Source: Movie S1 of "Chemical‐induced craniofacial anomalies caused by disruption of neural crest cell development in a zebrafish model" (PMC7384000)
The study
The authors expose zebrafish embryos to 12 chemicals known to be teratogens in mammals, from 4 hours post fertilization (hpf), and examine the head skeleton, eyes, otic vesicles, heart and gene expression.

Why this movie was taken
It is the control in a set of 14 heart movies (this control, a DMSO vehicle control, and one per chemical). It shows a wild-type (RIKEN WT) embryo at 72 hpf with no test chemical; the control medium in the study is E3. Eggs had their chorions removed with protease before the experiment. The embryo is embedded in 3% methylcellulose and recorded under a stereomicroscope in bright field. There is no fluorescent marker or stain; colours come from the tissue, pigment and lighting. Single panel, with no printed label, clock or scale bar; frame interval and pixel size are not given. Many frames in the file are repeats. The zebrafish heart has one atrium and one ventricle; from such movies the authors measured the size of both chambers at maximum diastole and counted beats in a 10-second window.

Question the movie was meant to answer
What do the shape, size and beating of the heart look like in an embryo given no test chemical?

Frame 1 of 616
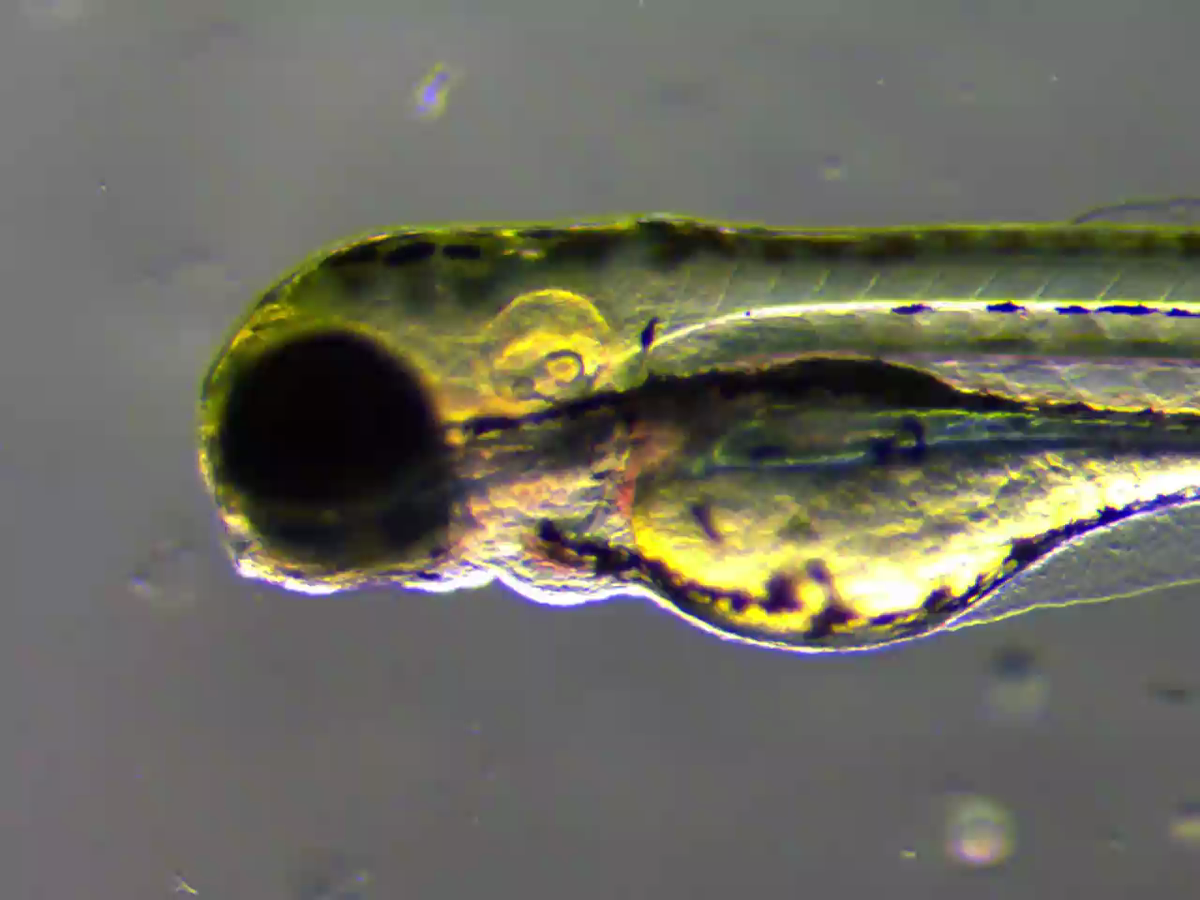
At 72 hpf the embryo already depends on a working two-chambered heart, tucked under the throat between the eye and the front of the yolk. In zebrafish at this age, venous blood crosses the yolk into the atrium, which contracts first and fills the ventricle; the ventricle then drives blood through the outflow tract to the pharyngeal arches and aorta. Pacemaker cells at the venous inflow set the rhythm, a delay at the atrioventricular canal keeps the chambers in sequence, and valves forming there limit backflow. Because oxygen still diffuses through the skin, embryos can survive poor circulation for days, so heart defects can be scored in living animals. This unexposed embryo supplies the baseline for chamber size and rate.

Its anatomy looks healthy: the body axis is straight, the eye fully pigmented, the otic vesicle holds two otoliths, and the trunk muscle is divided into regular segments. Haemoglobin tints the cardiac region and a strip along the front of the yolk, probably blood in the atrium or its inflow. The pericardial wall bulges only slightly, with no fluid-swollen sac, which argues against oedema. One still cannot show the beat phase or rhythm, and the chamber borders are indistinct here.

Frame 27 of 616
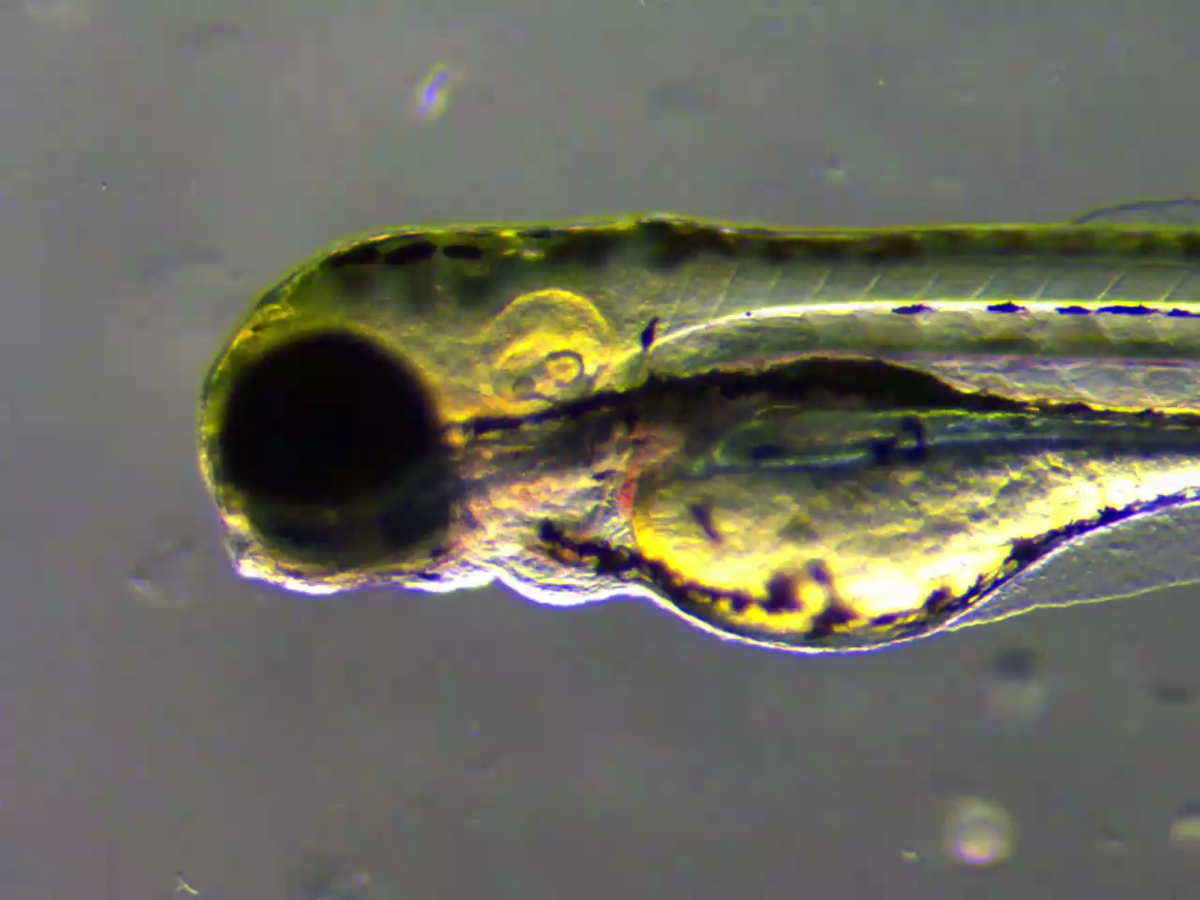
The heart is beating, and blood alternately collects in and leaves the inflow side. The haemoglobin-tinted strip against the front of the yolk widens, then extends down and forward towards the pigmented pericardial floor, and by the current frame has narrowed again to a short band. This reversible filling supports the earlier suggestion that the strip is blood in the atrium or its inflow: venous return probably distends the thin-walled atrium in diastole, and its contraction then pushes blood through the atrioventricular canal.

A reddish patch beneath the pigment, probably the ventricle, is strongest at the start, when the atrial strip is narrow, and fades as the strip fills. In the current frame, as the strip collapses, tint reappears in a gap in the pigment and faintly beneath it. That opposite timing fits ventricular ejection during atrial filling and ventricular filling by atrial contraction, though the ventricle's border is too unclear to be sure. The pericardial outline stays nearly constant, so the chambers seem to exchange volume within it. The long distended stage is one repeated image, not a pause in the heart, so this beat gives no rate.

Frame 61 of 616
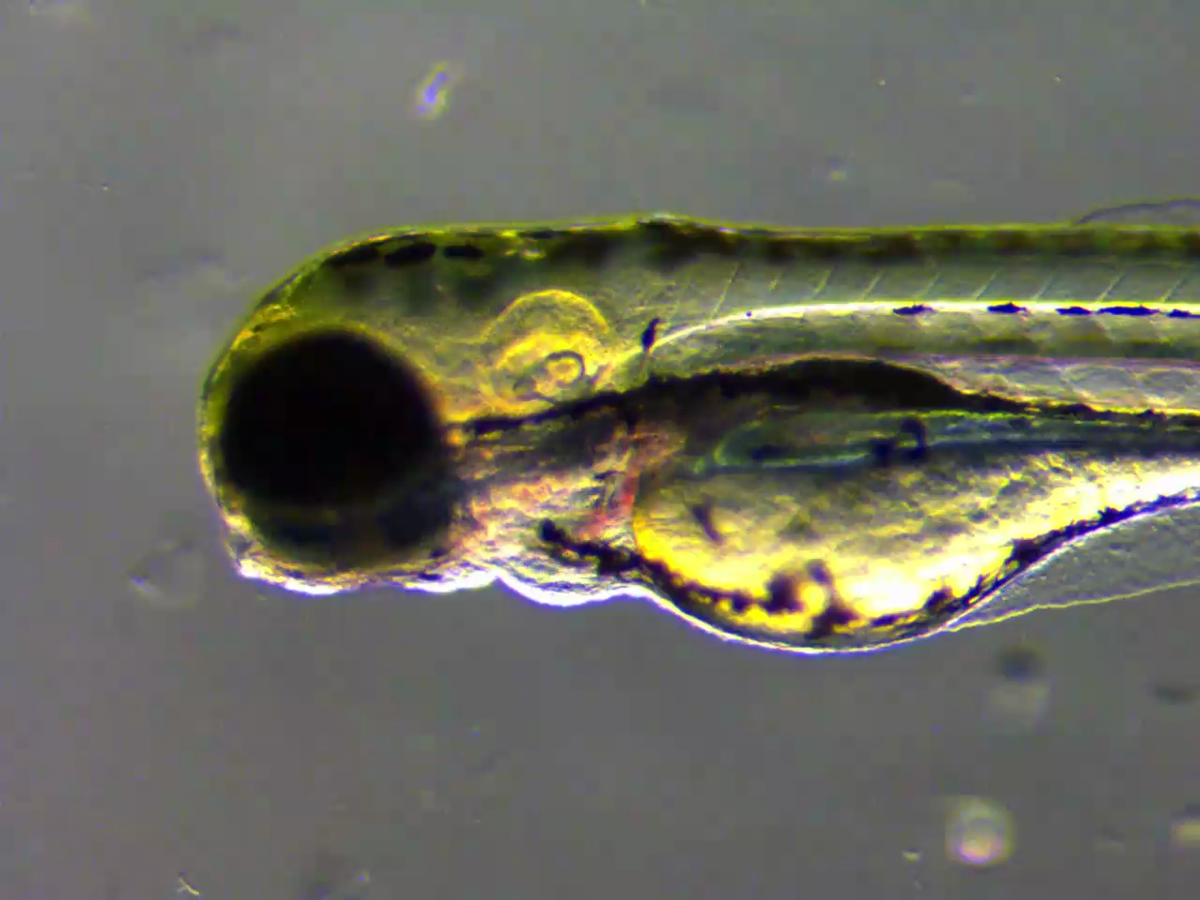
The heart fills its atrium, empties it into the ventricle and refills it, ending with the atrium near full, whereas the previous frame caught it nearly empty; the difference is beat phase, not a lasting change in size. As the distended atrium empties, the haemoglobin-tinted strip first thins beside the yolk while blood still lies forward, close to the pericardial pigment. That forward blood then clears and a reddish patch appears beneath the pigment, as expected if atrial contraction loads the ventricle. The patch fades while the atrium is only starting to refill, probably as the ventricle ejects.

Atrial refilling is slower, taking roughly two thirds to three quarters of the cycle: blood widens the strip at the yolk, then spreads down and forward. Emptying is fast but not simultaneous. The order seen here fits contraction starting at the venous inflow, where the pacemaker lies, and running towards the atrioventricular canal, although twisting of the atrium could look similar. Refilling depends on venous return at low pressure.

This order strengthens the atrium and ventricle assignments and fits normal atrioventricular conduction. Valve competence cannot be judged, because small backflow would not show here.

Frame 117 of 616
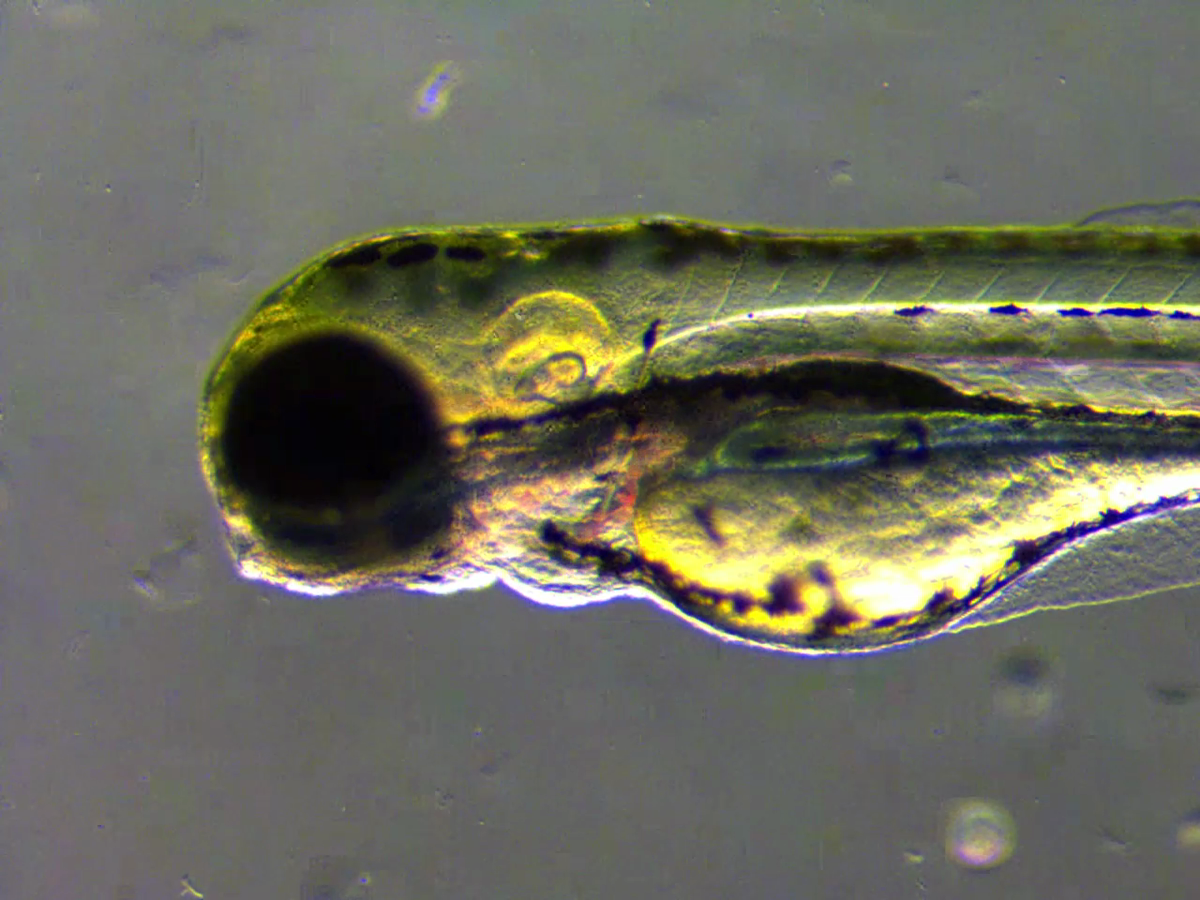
The heart keeps the same working pattern across these three atrial contractions, and each is followed by ventricular filling. The atrium returns to a similar near-full state, with its haemoglobin-tinted strip reaching about as far down and forward as before, so there is no sign of progressive distension or failing emptying.

In the second and third contractions the strip again thins beside the yolk while blood remains forward at the pericardial pigment, and only then does blood appear fully beneath it. That presumed ventricular patch then fades while the atrium slowly refills. This one-to-one pairing is what intact conduction predicts; in other zebrafish embryos, conduction block can make the ventricle miss atrial beats. Repeatable refilling also suggests that heart muscle relaxes fully between contractions, probably because calcium is pumped back into its internal stores, and that venous return is steady.

The pericardial outline shows no new swelling, so oedema remains unlikely. Ventricular size is still hard to judge because pigment and overlying tissue hide its border.

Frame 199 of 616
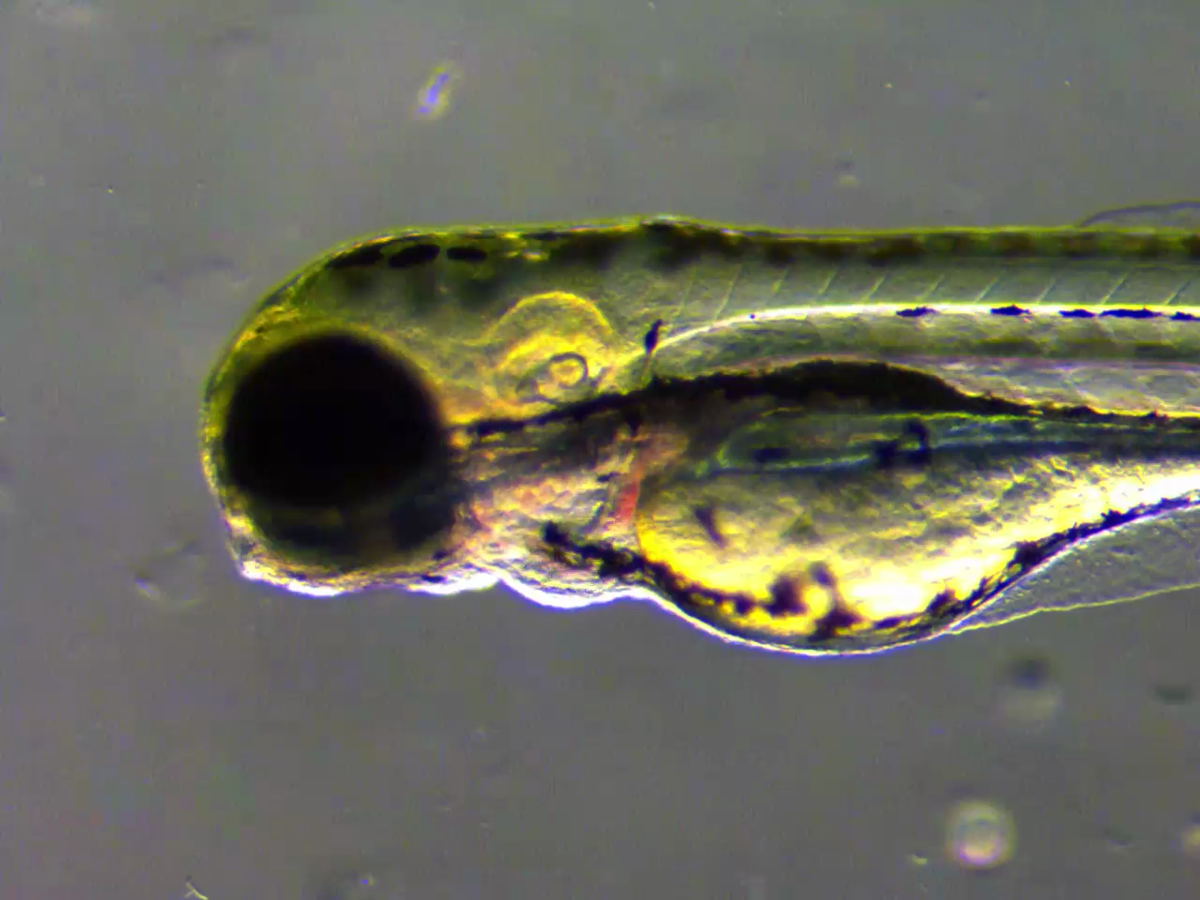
The heart is now early in atrial refilling, just after the ventricle has begun to eject, so the shorter atrial strip compared with the previous frame reflects beat phase, not shrinkage. Five atrial contractions lead here, and each is followed by ventricular filling. In the latest, blood spreads down and forward from the yolk until the atrium is distended, the strip thins beside the yolk while blood remains forward, and the presumed ventricle then reddens beneath the pericardial pigment. By the current frame that patch has partly faded, while blood is already gathering as a compact, deeply tinted band against the yolk.

The two chambers therefore overlap: venous blood starts entering the relaxing atrium before the ventricle has finished emptying. In mammalian hearts, ventricular shortening helps draw blood into the atrium; a similar effect inside this snug pericardium is possible, but venous pressure alone could also explain the refill.

No ventricular filling is missed and no new pericardial swelling appears, which supports a stable control heart.

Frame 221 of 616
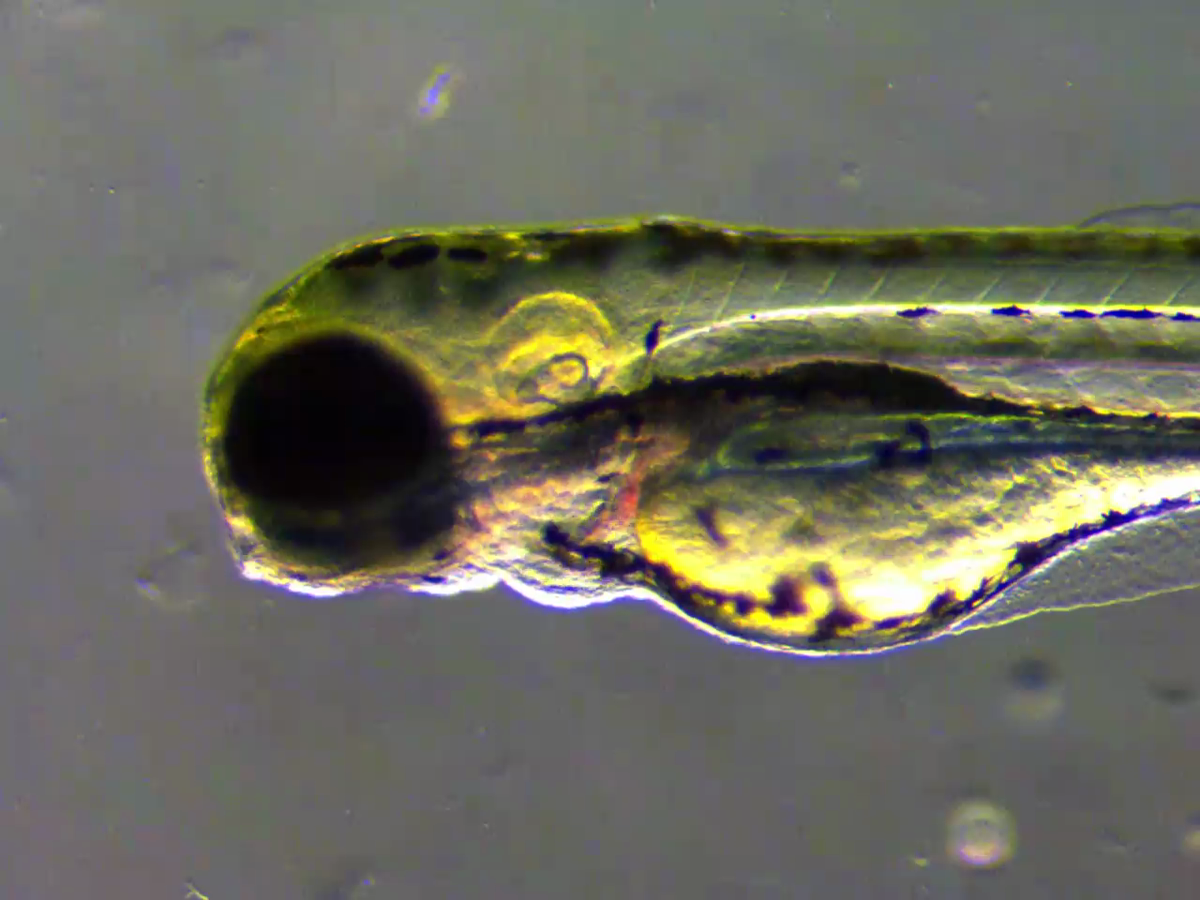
The heart completes another atrioventricular cycle and finishes slightly further into atrial refilling than before, with blood now reaching down and forward from the yolk instead of lying compactly against it. The atrium first distends towards the pericardial pigment, then empties abruptly. The presumed ventricle reddens beneath that pigment as the atrial strip retracts, stays filled briefly while blood starts to collect again at the yolk, and has largely cleared by the current frame.

That short filled state separates atrial emptying from ventricular ejection. It fits the conduction delay at the atrioventricular canal: in other zebrafish embryos, the muscle cells there pass the electrical impulse slowly, giving the ventricle time to fill before it contracts. The movie shows only blood movement, so electrical delay cannot be separated from the time the ventricular muscle needs to build force.

The fading patch suggests effective ejection, but without a clear ventricular border the ejected volume cannot be estimated.

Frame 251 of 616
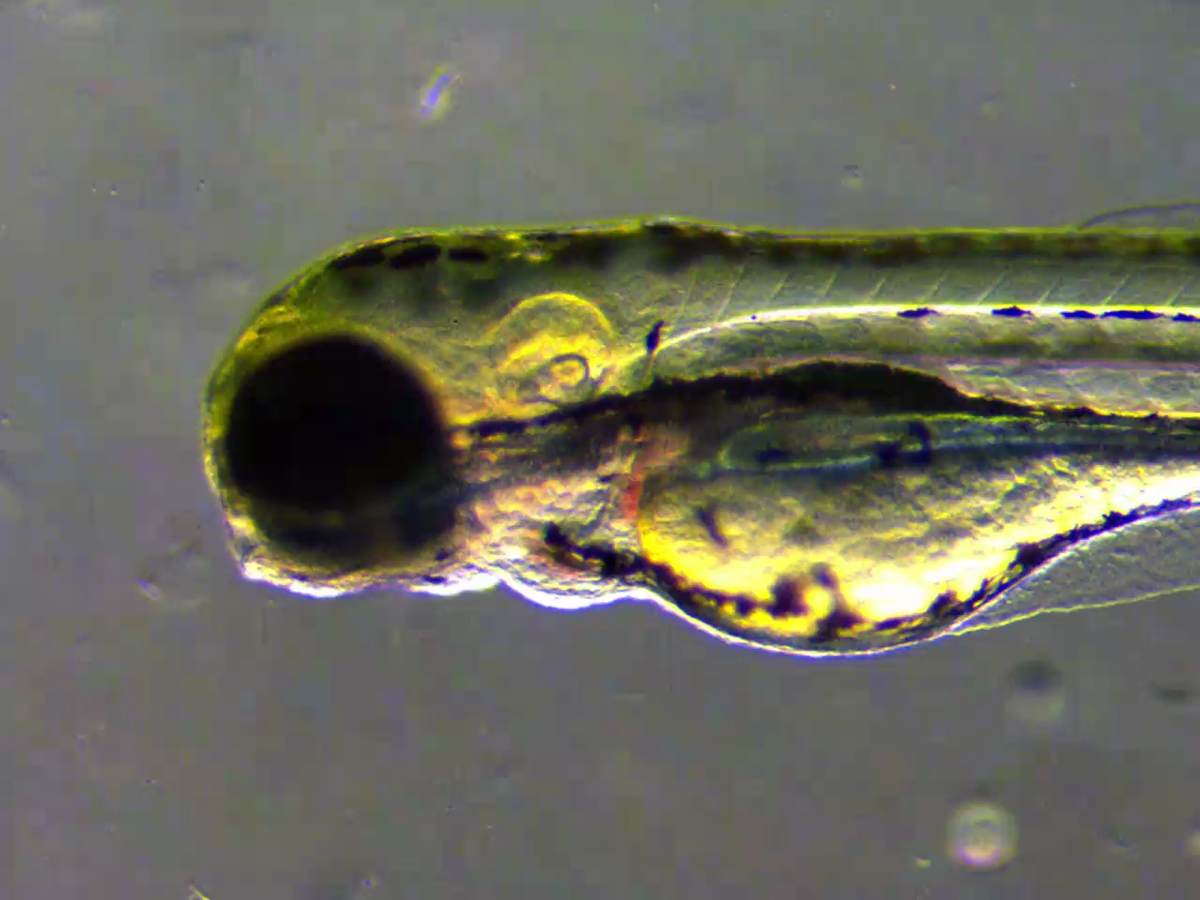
The heart has moved blood from atrium to ventricle twice since the previous frame, so the partly filled atrium seen then is now contracted and the ventricle is probably near its fullest. After the first transfer the ventricular patch fades and venous blood again distends the atrium down and forward from the yolk. In both beats the strip beside the yolk thins before the forward blood leaves; in the second, blood appears around the pericardial pigment and in a gap within it, then as a broader patch beneath it. That short progression fits blood crossing the atrioventricular canal and spreading into a relaxed ventricle.

The two chambers therefore reach maximum diastole at different moments: the atrium just before its strip retracts, the ventricle about now. Comparing their sizes in a single frame would understate one of them.

A narrow haemoglobin-tinted column stays against the yolk even with the atrium contracted. It is probably blood waiting in the venous inflow, ready to start the next filling, although blood left in the atrium could look the same. The rhythm and pericardial outline show no new abnormality.

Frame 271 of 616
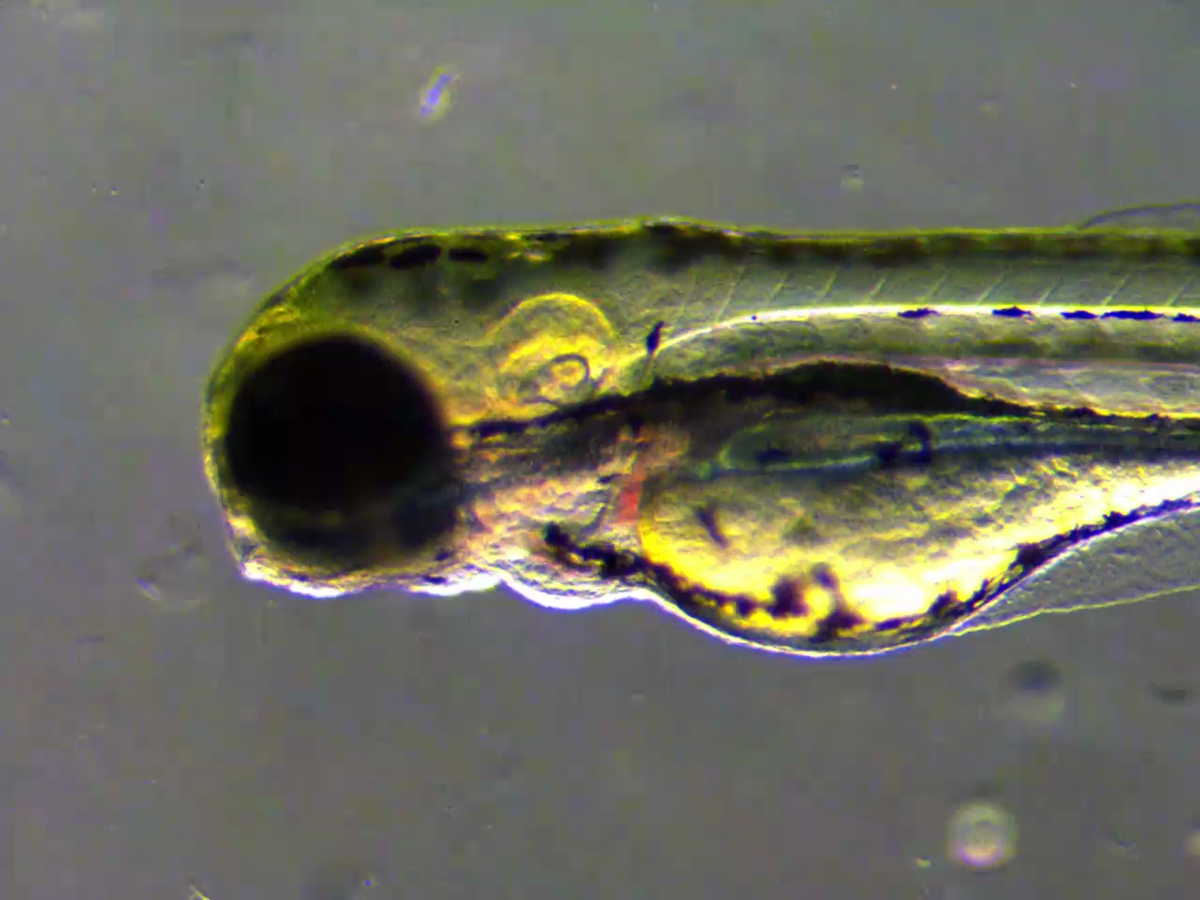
The heart completes another atrioventricular cycle and is again in early atrial refilling, with the presumed ventricle beginning to eject. From the filled-ventricle state of the previous frame, the patch beneath the pericardial pigment fades as blood widens the strip at the yolk, then spreads down and forward until the atrium is distended.

Atrial emptying again has a direction. The strip first narrows beside the yolk while blood still lies forward, close to the pigment; that forward blood then clears and the ventricular patch reddens. This fits contraction starting at the venous inflow and travelling towards the atrioventricular canal, as pacemaker cells at the inflow would produce. Such an order would push blood forward and limit reflux into the veins. Twisting of the atrium could also contribute.

In the current frame the ventricular patch is still tinted, but the tint has spread to tissue just in front of the pigment, where the ventricle should lead into its outflow tract. Ejection has therefore probably begun. The ventricle fills again after this atrial beat, with no new pericardial swelling.

